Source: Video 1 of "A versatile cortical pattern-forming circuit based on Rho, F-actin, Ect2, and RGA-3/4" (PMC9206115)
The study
The authors examine RGA-3/4, a Rho GAP (a class of protein that promotes Rho inactivation), in the cortex of starfish and frog eggs, oocytes and embryos. Extra Ect2, a Rho activator, was already known to elicit sustained waves of Rho activity in starfish oocytes after meiosis.

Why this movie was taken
To compare doses of RGA-3/4. Postmeiotic starfish (Patiria miniata) oocytes express excess wild-type Ect2, mCherry-rGBD (active Rho, cyan/blue in colour panels) and wild-type mNeon-RGA-3/4 (orange), the latter at 25, 75 or 200 ng/μl (needle concentration). The opening has three panels of one oocyte: RGA-3/4 alone (left, grey), merge (centre), active Rho alone (right, grey). The ending shows merges of the three doses side by side, lowest at left. Single superficial confocal planes, every 4 s; clock in min:s. The clock probably restarts for each of about four 6-min sequences (inferred from frame count). Yolk autofluoresces in the background. Scale bar 50 µm.

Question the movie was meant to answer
Where and when does RGA-3/4 appear relative to active Rho, and does its dose affect Rho activity patterns?

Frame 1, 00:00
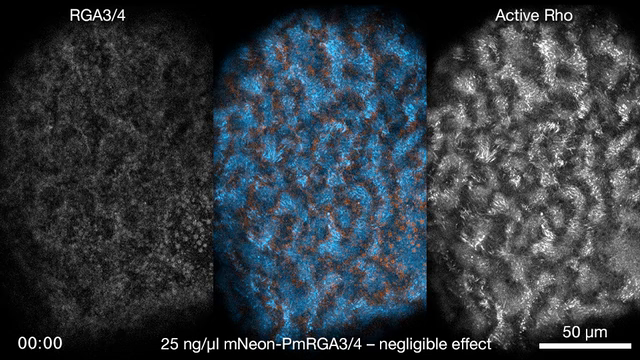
The oocyte's cortex, the thin layer of plasma membrane and actin beneath its surface, is already in an excitable state, with Rho active in some regions and quiet in their neighbours. Ect2 loads Rho with GTP at the membrane. In other work active Rho recruits more Ect2 and also drives actin assembly, and the actin brings in RGA-3/4, the GAP that speeds GTP hydrolysis and shuts Rho off (PMC12324453). Fast positive feedback with slower negative feedback lets a zone of activity spread to resting cortex and leave a refractory zone behind. Extra Ect2 strengthens the activating arm here, and graded doses of RGA-3/4 will test the inhibiting arm.

At the lowest dose, rGBD marks active Rho in curved bands, arcs and patches, mostly 5 to 8 µm wide and up to about 11 µm, separated by low-Rho cortex. This fits wave fronts caught mid-travel, though one frame cannot show motion. Fine bright streaks within the bands are probably microvilli or other folds that concentrate membrane. RGA-3/4 gives only a weak signal with hints of broad bands, so its timing relative to Rho cannot yet be judged. The round granules low on one side are probably autofluorescent yolk rather than recruited GAP.

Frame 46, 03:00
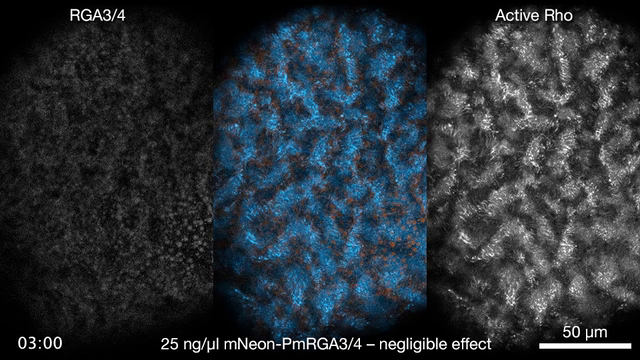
The cortex is oscillating: each spot switches Rho on and off about once every 104 s, staying active for roughly half of that. Cortex that was quiet fires while active cortex goes dark, so the bands, arcs and rings have largely inverted after about 50 s, yet a good part of the pattern returns one cycle later. Typical band width and spacing (about 18 µm) hold steady, so activation and delayed inhibition remain balanced. Spacing divided by period implies fronts travelling at roughly 0.2 µm/s.

RGA-3/4 is faint but it does cycle. Its level at each spot peaks about 24 s after active Rho, a quarter of a cycle later, and is lowest just before Rho rises again. That is the order expected if the GAP is recruited by what Rho builds and then helps end the pulse. At any instant the two are neither matched nor opposite: RGA-3/4 overlaps the falling side of each Rho band and extends into the cortex behind it. Both signals dim gradually, probably through bleaching. The granules largely keep their places while Rho cycles, which supports reading them as yolk.

The caption calls this dose's effect negligible. Vigorous Rho pulses fit that, but this movie shows no oocyte without added RGA-3/4.

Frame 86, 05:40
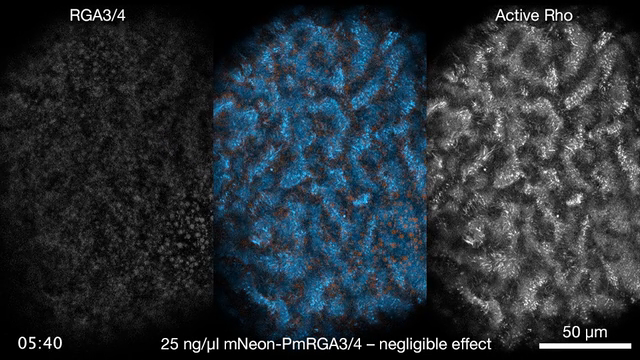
The cortex is still firing and recovering after nearly six minutes, with no sign that Rho activity is running down or locking into place. Contrast, band width and the roughly 104-s cycle all hold, so Ect2-driven activation still balances the inhibition that ends each pulse.

Local strength varies from cycle to cycle. One patch near the upper flank is at its dimmest at about 03:40, climbs for a minute to a peak at 04:44 well above its previous pulse, and is back near its low by 05:40. This is one turn of the ordinary cycle that fired harder than usual, perhaps where fronts met. The streaked spot lower in the oocyte also pulses: it is bright near 03:12, dims by 04:32 and is bright again near 05:20, about two minutes apart. It is probably folded membrane that reports Rho strongly each time the cortex there fires.

RGA-3/4 stays weak and yolk granules dominate its channel by eye, but its level still follows active Rho by about a quarter of a cycle. Even at this dose the GAP is being recruited in the wake of each pulse.

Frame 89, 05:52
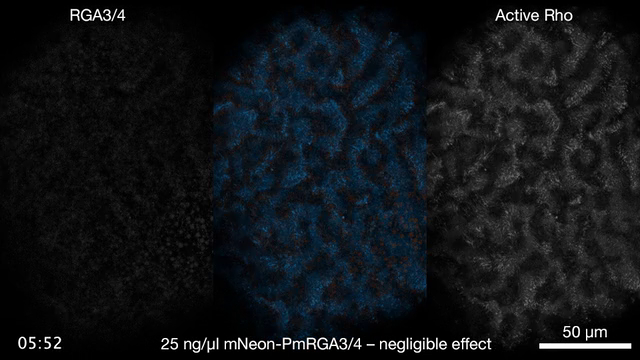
The cortex is most likely still excitable. Active Rho, RGA-3/4 and the yolk granules all darken together within 12 s while the Rho bands keep their contrast with the gaps. No GAP-driven shutdown would dim yolk autofluorescence too, so this is almost certainly the sequence being faded out.

Beneath the fade, most fronts keep their identity: the long diagonal bar and the large arc on the upper flank stay recognisable, shifting by no more than a few micrometres. Twelve seconds is only about a ninth of a cycle here, so fronts creep rather than reset. Locally, Rho is still turning over: a narrow band beside the yolk-rich area fades more than its neighbours, and rounded low-Rho gaps become clearer in the lower cortex, probably where inhibition has just ended a pulse.

RGA-3/4 is dim, but its pattern already resembles where Rho was active 12 s earlier more than where Rho is active now. That is what a GAP trailing each pulse should do.

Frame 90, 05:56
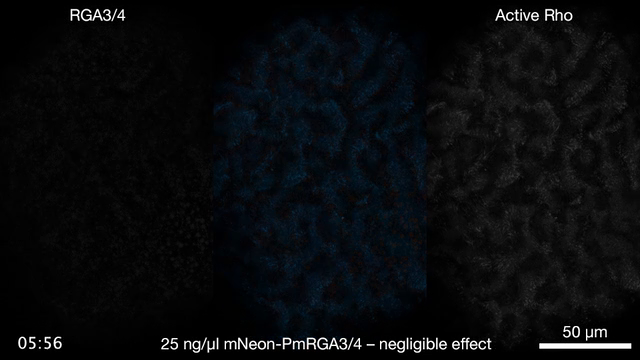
The cortex shows no new Rho event in these 4 s. The large arc on the upper flank, the diagonal bar and the partial ring nearby all keep their positions and outlines as the sequence fades further. Four seconds is short compared with the life of a front. The band spacing and cycle length in this oocyte imply a speed of roughly 0.2 µm/s, so a front would advance less than 1 µm here, a small fraction of its roughly 7 µm width.

At the end of the low-dose sequence, then, the oocyte still has high-contrast bands of active Rho separated by quiet, recovering cortex. Activation by Ect2 and delayed inhibition both appear intact, and the small extra dose of GAP has not silenced the cortex. RGA-3/4 is now little more than speckle to the eye, so this pair of views adds little about its timing, but over the sequence it followed Rho by about 24 s.

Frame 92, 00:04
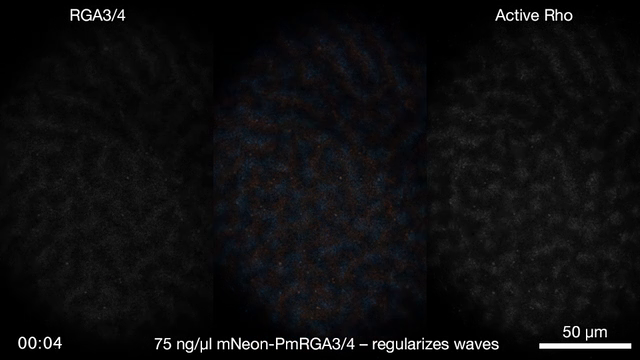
This is a different oocyte with three times the needle concentration of RGA-3/4, so it is a comparison rather than a continuation. Its cortex is strongly patterned, and RGA-3/4 now forms clear bands of its own. They are offset from the bands of active Rho rather than their exact opposite, overlapping one side of a Rho band and running on into the gap beside it. The GAP is therefore probably concentrated at the cortex where Rho has just been on, perhaps via the actin that Rho builds, and there helps switch Rho off. One frame cannot show which comes first.

Active Rho is in somewhat narrower, more closely packed zones than before, roughly 6 µm wide and 14 µm apart, compared with 7 and 18 µm. They run as parallel stripes on the upper flank and break into short bars and patches below. Stronger local inhibition would shorten each Rho pulse and narrow its band, though oocytes may also differ in Ect2. The sequence is still fading in, so absolute Rho levels cannot be compared between doses.

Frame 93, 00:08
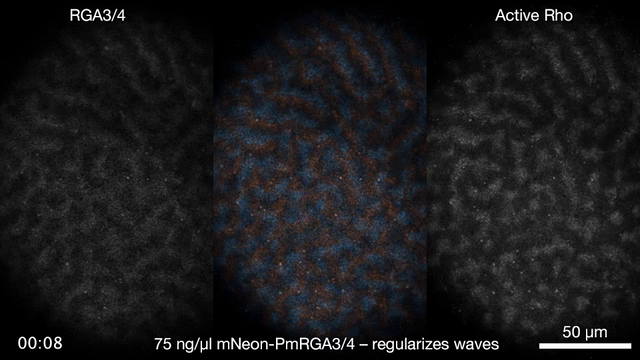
The cortex shows no clear new Rho event in these 4 s. Active Rho, RGA-3/4 and the small bright granules all brighten together, so this is the sequence fading in rather than Ect2 switching on more Rho. The parallel stripes on the upper flank and the short bars and patches below keep their places, as expected if fronts move only about a micrometre in this time.

The offset between GAP and active Rho recurs with the same zones in the same places, so it is real cortical organisation rather than noise. RGA-3/4 is only modestly enriched in its bands: they are distinct on the upper flank, but in the lower cortex it is nearly even. Probably a diffuse pool of GAP acts everywhere, with extra recruited locally to end each pulse. The GAP pattern now resembles Rho's pattern 4 s ago slightly more than Rho's present pattern, a first hint that it trails, though a longer interval is needed to be sure.

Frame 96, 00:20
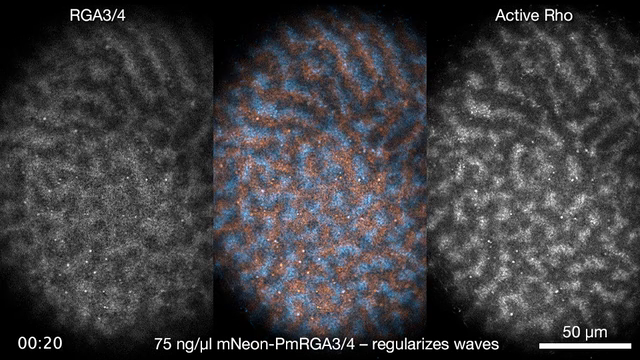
The GAP is trailing Rho across the whole cortex. Over these 12 s active Rho moves on, and RGA-3/4 now lies where Rho was active at the start of the interval, not where Rho is active at the end. That is recruitment in the wake of each front, as delayed inhibition requires. The overall brightening is the fade-in and cannot make one signal take over the other's earlier pattern.

The Rho zones creep and bend rather than switching as a whole. The stripes on the upper flank remain recognisable. In the middle of the oocyte, short zones of active Rho sharpen into a partial ring around RGA-3/4-rich cortex, and a small arc below it curls more tightly.

Some narrow bars, clearest on the flank beside the stripes, are low in both signals, so the cortex has three local states: Rho active, GAP enriched, and neither. The last is probably cortex that has shed its GAP and is ready to fire again, although uneven focus near the oocyte's edge could darken both there. The order Rho, then GAP, then recovery fits what each region does here.

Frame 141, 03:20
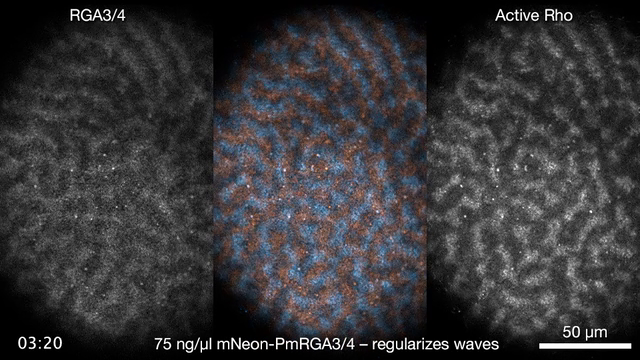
The cortex fires Rho at this dose about once a minute, faster than the roughly 104 s at the low dose, with each spot active for about 28 s. RGA-3/4 follows Rho by about 16 s everywhere, again a quarter of a cycle, so inhibition arrives sooner as well as more strongly. Cortex with low Rho but high GAP stays quiet, while cortex low in both is where Rho rises next. That is refractoriness and recovery made visible.

The same pattern largely returns after one cycle, more faithfully than at the low dose, which is the best support here for the caption's "regularizes waves". On the upper flank the parallel stripes are a train of fronts moving outward, at roughly 0.25 µm/s, that repeatedly meets a train coming inward from the edge and is extinguished there, as colliding excitable waves must be because each runs into the other's refractory cortex.

Near the middle, Rho alternates between a compact spot and a partial ring, once per minute at the same site. A rotating spiral core or local pacemaker probably drives this.

The bright granules hold still for only about 10 to 20 s before shifting or leaving the focal plane, so they are probably mobile yolk just beneath the cortex.

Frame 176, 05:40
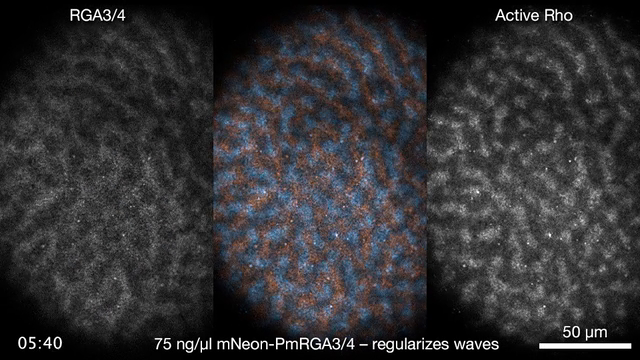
The cortex keeps cycling at this dose, so the extra GAP shapes Rho pulses without exhausting excitability. Each spot still fires about once a minute, and band width, spacing and contrast do not run down. Excitation and delayed inhibition remain balanced, with each patch recovering before it fires again.

Fronts join and break within a cycle: a long band crosses the middle at 04:08, while by 05:16 to 05:40 short bars and patches dominate there. Fronts probably connect where cortex has recovered and break where it is still refractory. On the upper flank the stripes persist as successive fronts, with outward- and inward-moving trains still meeting along much the same line. A small Rho ring on the side of the oocyte at 04:32 is gone by 04:52, consistent with a brief local pulse.

RGA-3/4 bands go on trailing Rho by about 16 s, and the RGA-3/4 loop in the lower cortex beside a Rho patch probably marks a front that has just passed. The GAP is thus a quarter of a cycle behind Rho rather than simply opposite to it.

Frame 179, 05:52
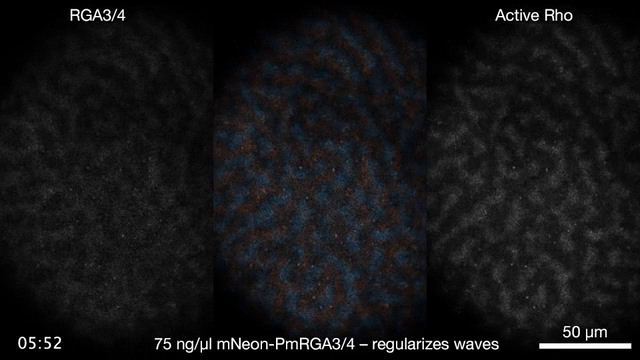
The cortex is still joining and reshaping its Rho zones as this sequence is faded out. Active Rho, RGA-3/4 and the granules all dim together, so the darkening is not GAP silencing Rho. Twelve seconds is a fifth of a cycle here, enough for fronts to move about 3 µm: short Rho patches on the lower side link into a slanting band, while the parallel stripes on the upper flank stay recognisable. Fading alone would not bridge the gaps between patches, so Rho has probably spread through recovered cortex between neighbouring fronts.

In the lower cortex, Rho patches around the RGA-3/4 loop merge into a curved band, while a smaller Rho zone persists inside it. This nested arrangement could be successive pulses from one site, with a GAP-rich refractory zone between them, or part of a spiral.

RGA-3/4 now closely matches where Rho was active at 05:40 and bears almost no relation to where Rho is active now. At this dose, then, the cortex stays excitable to the end, with GAP trailing each Rho front.

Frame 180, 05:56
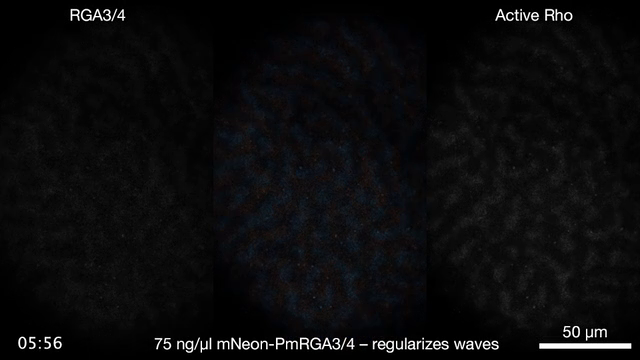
The cortex shows no clear new Rho event in these 4 s. The slanting band on the lower side, the curved band with its smaller Rho zone inside, and the parallel stripes on the upper flank all keep their places while the sequence fades almost to black. Rho zones look more broken up, but dim, noisy signal could cause that, so I would not read it as GAP cutting the bands apart. The linked bands have at least not visibly moved on, as expected if fronts advance only about a micrometre in this time.

RGA-3/4 is still offset from the Rho zones, most legibly on the upper flank, and its pattern matches where Rho was active 16 s ago. The middle dose therefore ends with Rho pulses still firing about once a minute in narrow, closely spaced zones, each followed by modest GAP enrichment. Added GAP has probably sharpened and hastened local inhibition without overwhelming Ect2. Rho leads and the GAP follows.

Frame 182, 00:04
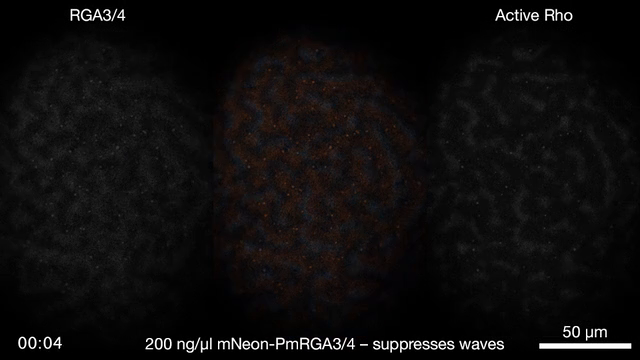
This is a third oocyte, with the most added RGA-3/4, and its cortex still switches Rho on, but in less of its area. Active Rho covers about 30% of the cortex, against about 36% at the middle dose and 41% at the lowest. It forms thin, curved segments about 5 µm wide, with wider quiet gaps between them, plus one long arc along the flank. Extra GAP probably ends each pulse sooner or raises the threshold Ect2 must overcome, so less cortex is active at once. The caption says this dose "suppresses waves"; if so, suppression is not abolition here, and one frame cannot show whether these zones travel.

RGA-3/4 dominates the merge as a broad, connected network, with Rho segments running along and partly over its edges. Its enriched bands cover about the same share of the cortex as at the middle dose, so the dominance reflects overall signal and how the channels are displayed more than a wider spread. The sequence is still fading in, so weak rGBD signal alone does not show weaker Rho pulses. The scattered bright dots could be yolk or small GAP clusters.

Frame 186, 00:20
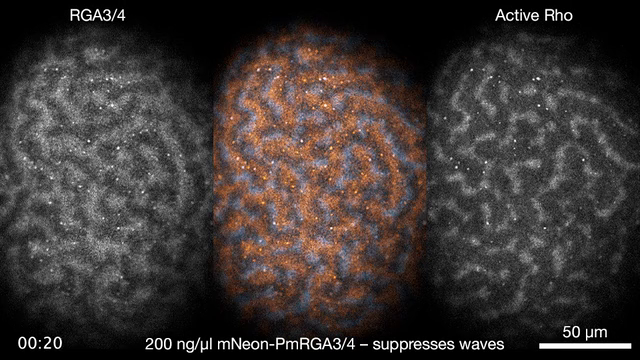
The cortex is still propagating Rho waves at the highest dose, and the GAP visibly trails them. Over 16 s the long arc of active Rho on the flank creeps toward the oocyte's edge by roughly 4 µm, about 0.25 µm/s, and its lower end extends and curls inward. Deeper in the cortex, short Rho segments join into an arch, a change of shape that the fade-in cannot explain. Rho is spreading into cortex that has recovered.

RGA-3/4 forms broad bands beside the thin Rho zones. By 00:20 these bands match closely where Rho was active at 00:04 and are almost unrelated to where Rho is active now. One band follows the inner, trailing side of the moving arc. GAP also lies ahead of the arc, left by an earlier front. Each front is therefore pursued by the inhibitor it has just summoned.

Active Rho still covers only about 30% of the cortex once the signal is full, so its smaller active area is not a fade-in effect. Suppression, if present, may mean shorter or weaker pulses.

Many of the bright dots show in both channels, favouring yolk over GAP clusters.

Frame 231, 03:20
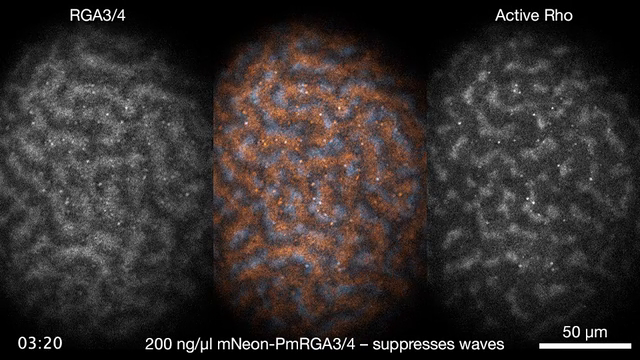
The cortex oscillates at the highest GAP dose too, each spot firing Rho about every 55 s and staying active for about 22 s, a smaller share of the cycle than at lower doses. Cortex that has just been active must therefore still recover and fire again, so any suppression here is partial. RGA-3/4 follows Rho by 12 to 16 s across the field, again about a quarter of a cycle. Rho rises next where both signals are low and stays low where GAP is high.

The flank arc is not one lasting front but a train: fronts keep arising inward of it and run out toward the edge at about 0.25 µm/s. In the lower-central cortex a bent Rho front re-forms at the same place every 52 s, at 00:44, 01:36, 02:28 and 03:20. A stable spiral core nearby would explain both the train and the punctual return.

By 03:20 some Rho zones look short and soft, but their contrast relative to the surrounding cortex has not fallen, and both signals dim slowly as bleaching would. Nothing shows GAP progressively cutting fronts short.

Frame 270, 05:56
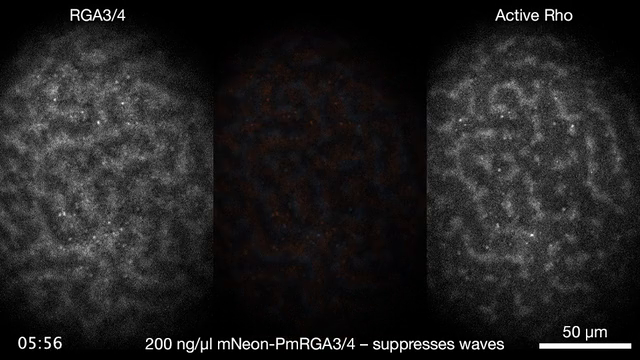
The cortex stays excitable to the end of the highest-dose sequence, so this much added RGA-3/4 still does not stop Ect2 from driving Rho. The merge fades out, but the separate Rho and RGA-3/4 views stay visible, and Rho contrast persists there. Active Rho is short and patchy at 03:44, forms longer bars in the lower cortex by 04:12 to 04:40, and ends as connected arcs, with a hook near the top and nearly parallel bands along the flank. Short and long forms are passing phases of a cycle, not progressive cutting of fronts by GAP.

The bent Rho front in the lower-central cortex appears again at 04:12 and 05:04, and its arm is back, slightly shifted, at 05:56. The interval is 52 s each time, one cycle, so this site fires on schedule, probably around a fixed spiral core.

RGA-3/4 keeps following each front by 12 to 16 s, so inhibition is renewed in every cycle. "Suppression" here means brief, thin pulses rather than silence. Relative to the quiet cortex around them, the pulses are about as strong as at the middle dose.

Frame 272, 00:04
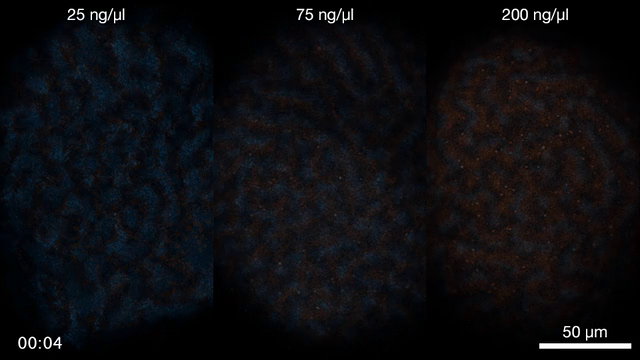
The cortex spends less of its area on active Rho as RGA-3/4 dose rises, the shift expected if added GAP opposes Ect2. These are the same three oocytes replayed from their starts, since the middle dose's parallel stripes and the highest dose's flank arc are recognisable, so this is a comparison rather than a later time.

At the lowest dose, active Rho fills zones mostly 5 to 8 µm wide and covers about 40% of the cortex. At the middle dose the zones are narrower and more closely packed, while at the highest they are thin, about 5 µm, and cover under a third. Faster GTP hydrolysis would shorten each pulse. The merge also runs from Rho-dominated to GAP-dominated, but that depends on display scaling, so it cannot by itself show weaker pulses.

The feathery streaks, probably microvilli, are obvious only at the lowest dose; stronger Rho could build more actin there, though focus may differ. With one oocyte per dose, unequal Ect2 or rGBD expression could also contribute.

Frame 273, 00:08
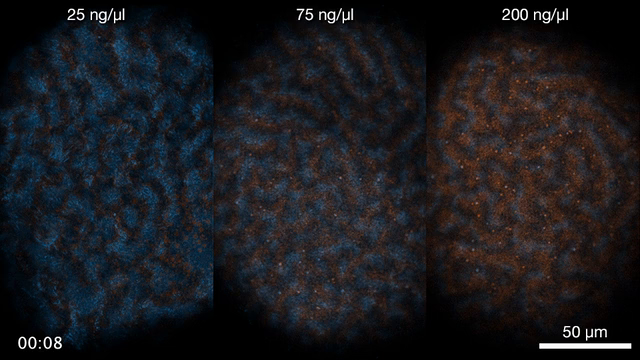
None of the three cortices shows a clear new Rho event in these 4 s. Active Rho and RGA-3/4 brighten together at every dose, so this is the fade-in rather than Ect2 gaining on the GAP. The broad Rho zones at the lowest dose, the parallel stripes at the middle dose and the flank arcs at the highest all keep their places. At the roughly 0.25 µm/s estimated earlier for the highest-dose arc, a front would move only about 1 µm.

The dose contrast survives the brightening: Rho still dominates at the lowest dose, while at the highest it runs as thin, faint bands through a GAP-rich network. That makes low signal a less likely cause of the difference, though unequal expression or display scaling remains possible. The clustered granules reappearing low on the side of the lowest-dose oocyte support the reading that this is a replay.

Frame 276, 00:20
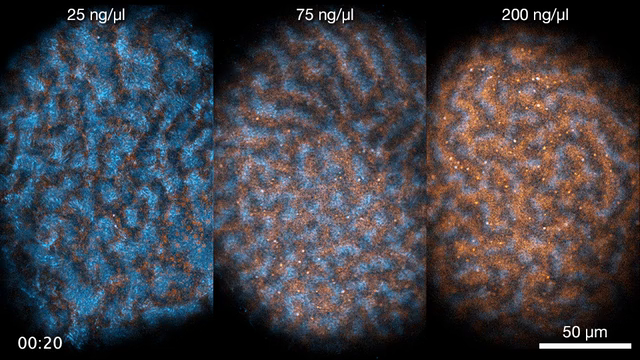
The GAP follows Rho at all three doses, most plainly at the highest. Over these 12 s the long flank arc of active Rho moves outward by about 3 µm, near 0.25 µm/s, and a distinct RGA-3/4 band lies along its inner, trailing side, where Rho was active at the start. The same holds across the field: RGA-3/4 at 00:20 matches Rho at 00:08 and not Rho now. This supports GAP being recruited in the wake of each front, probably partly via Rho-induced actin. The fade-in brightens everything, but cannot move one signal into the other's earlier place.

Beside the arc, a curved Rho arch encloses RGA-3/4-rich cortex and then a patch low in both, consistent with Rho, GAP, then recovery.

At the middle dose, a partial Rho ring sharpens around a GAP-rich centre, and the GAP pattern likewise matches Rho 12 s before. At the lowest, Rho zones change more slowly and RGA-3/4 is too faint for the eye to time, but it too resembles earlier Rho more than present Rho. Rho stays excitable at every dose, with the balance tilting toward inhibition as GAP rises.

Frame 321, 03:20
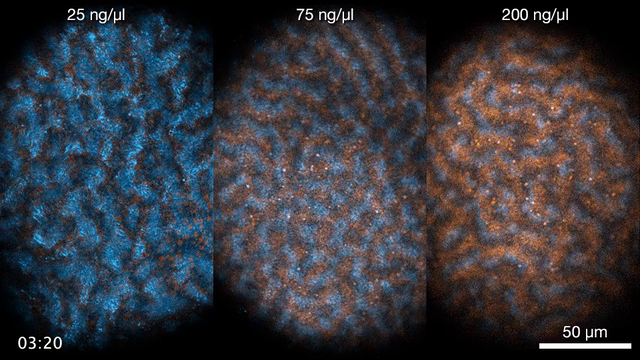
All three cortices keep cycling Rho for three minutes, and the doses differ in tempo as well as in form. Each spot fires about every 104 s at the lowest dose, 60 s at the middle and 55 s at the highest, with Rho active for about 52, 28 and 22 s. RGA-3/4 follows by about 24, 16 and 12 to 16 s, close to a quarter of a cycle each time. More GAP probably ends each pulse sooner, so cortex recovers and fires again sooner.

Order changes too. At the lowest dose, active Rho is redrawn as uneven zones, from narrow bars to broad patches. At the middle and highest doses the pattern one cycle later repeats the last more faithfully, supporting the caption's "regularizes waves" for the middle dose.

The feathery streaks at the lowest dose brighten where and when Rho rises. Their contrast against local Rho does not grow as they do so, so folded membrane simply carrying more rGBD explains them; Rho building new microvilli is not shown.

At the highest dose, thin Rho zones still reshape alongside trailing GAP bands, softening in places by 03:20 without losing contrast.

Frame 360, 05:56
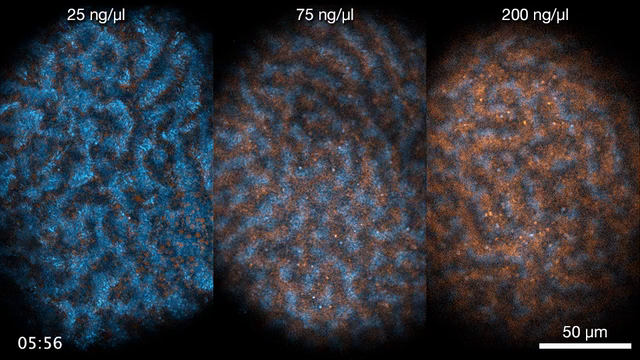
All three cortices are still cycling Rho at the end, so even the highest dose of RGA-3/4 reshapes excitability without abolishing it. At the lowest dose, an intense Rho patch on the flank peaks near 04:44, fades steadily through 05:28 and is lost among other zones by 05:56, leaving arcs, bars and a ring around a small patch. Such uneven pulses suggest weak inhibition lets some sites fire longer or harder.

The streaked spot lower in this oocyte dims until about 04:32, brightens again by 05:20 and is faint by 05:56, about two minutes after its previous pulse. It is probably folded membrane at a site that fires with the local cycle.

At the middle dose, narrow stripes and short bands keep even spacing while being redrawn each minute. At the highest, the bent Rho front clear at 05:04 breaks up, and its arm has re-formed one cycle later at 05:56. Together, the doses support graded inhibition: RGA-3/4 probably cuts each pulse short, making waves quicker and more repeatable and then confining them to less of the cortex. One oocyte per dose cannot exclude expression differences.

